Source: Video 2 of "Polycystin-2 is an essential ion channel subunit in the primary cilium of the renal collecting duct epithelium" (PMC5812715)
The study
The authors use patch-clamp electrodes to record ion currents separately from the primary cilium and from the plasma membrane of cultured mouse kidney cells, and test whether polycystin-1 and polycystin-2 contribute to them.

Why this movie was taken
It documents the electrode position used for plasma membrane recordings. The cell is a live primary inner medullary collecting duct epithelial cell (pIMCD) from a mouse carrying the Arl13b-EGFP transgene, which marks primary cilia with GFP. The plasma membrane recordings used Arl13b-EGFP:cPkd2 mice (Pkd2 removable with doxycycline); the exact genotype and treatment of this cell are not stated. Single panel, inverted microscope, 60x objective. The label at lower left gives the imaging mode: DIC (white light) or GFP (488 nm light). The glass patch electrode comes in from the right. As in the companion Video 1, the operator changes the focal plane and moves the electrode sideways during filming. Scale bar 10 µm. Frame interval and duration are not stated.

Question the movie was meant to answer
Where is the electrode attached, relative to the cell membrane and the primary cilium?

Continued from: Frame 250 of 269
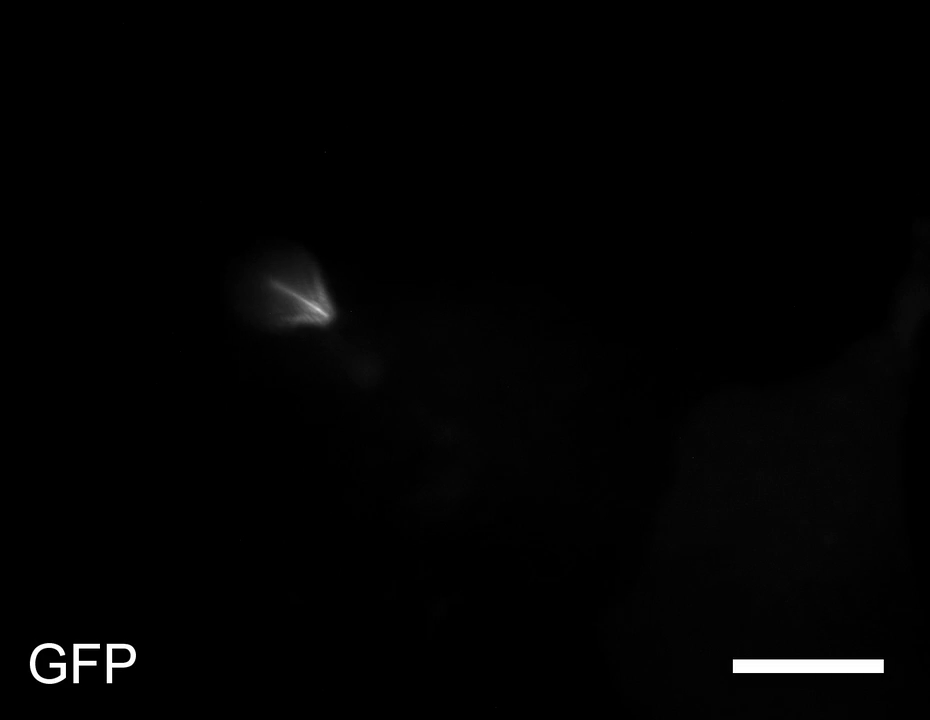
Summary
This kidney cell has one continuous surface membrane with two specialised regions: the plasma membrane over the thin cell body and the ciliary membrane marked by Arl13b-EGFP. A barrier at the ciliary base is known from other work to help them keep different proteins, so each must be patched separately. Frames 1-11 show the electrode tip at the nuclear margin of an intact cell. From frame 20, GFP reveals a single cilium about 15 µm away on the other side of the nucleus, probably belonging to the same cell. From about frame 90 to frame 150 the shaft leans over by about 20° about an anchored base, while the electrode, nucleus and granules stay put. With GFP alone (frames 170-250), opposite focus runs show a low base and a raised free end, so the true length exceeds the projected 5 µm or so; the shaft leans about 6° further by the end. The cell body shows no swelling, blebbing or retraction while visible. Most other change is refocusing or illumination. The film is a series of 27 still views, each held for about ten frames, so no rates can be read, and ionic current was not imaged.

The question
The electrode tip meets the cell body at the edge of the nucleus, about 15 µm from the ciliary base and on the opposite side of the nucleus. Frames 20, 60, 150 and 160 show tip and cilium together, so the movie clearly answers that the electrode is off this cilium. Frames 170-250 show no distinct ciliary signal at its last known site, but cannot show the glass. Attachment is only partly answered. While visible, the pipette keeps its sideways position to within about 0.15 µm, so there is no pull to test whether the membrane follows; in the companion Video 1 the end of the patched cilium does follow the moving electrode. DIC cannot reveal a seal. Contact with the apical plasma membrane is the likely reading, but a gigaohm seal needs the electrical record.

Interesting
1. The cilium turns by about 20° about its base between frames 60 and 170, although the electrode and granules do not move. Frames 60 and 100, at nearly the same focal level, already differ by about 9°, so the turn is real (high confidence). Its cause is not shown: moving medium may swing the cilium at its anchorage, as rigid-body rotation under flow is known [PMC3555858], or the cell cortex may move the basal body, as proposed elsewhere [PMC7105448]. Timed imaging with and without flow, and with a basal body marker and actomyosin inhibition, would separate these.

2. A faint patch lies about 4 µm from the ciliary base, toward the nucleus, with two fainter ones beside the nuclear margin (frames 170 and 250). They may be Arl13b on Golgi or recycling membranes, or lysosomal autofluorescence. Their presence is fairly certain, their identity not. Golgi, Rab11 and lysosome markers, plus a non-transgenic control, would test this.

3. A neighbour beside the pipette shaft glows weakly throughout its body, more than the patched cell's body, with an edge that follows the cell border, yet only one bright cilium appears in the field. Neighbours may differ in reporter level, autofluorescence or ciliation, or their cilia may lie outside the field or focus. The difference in glow is fairly certain, its cause not; wider z-stacks stained for acetylated tubulin, a centriole marker and Ki67, plus a non-transgenic control, would test these.

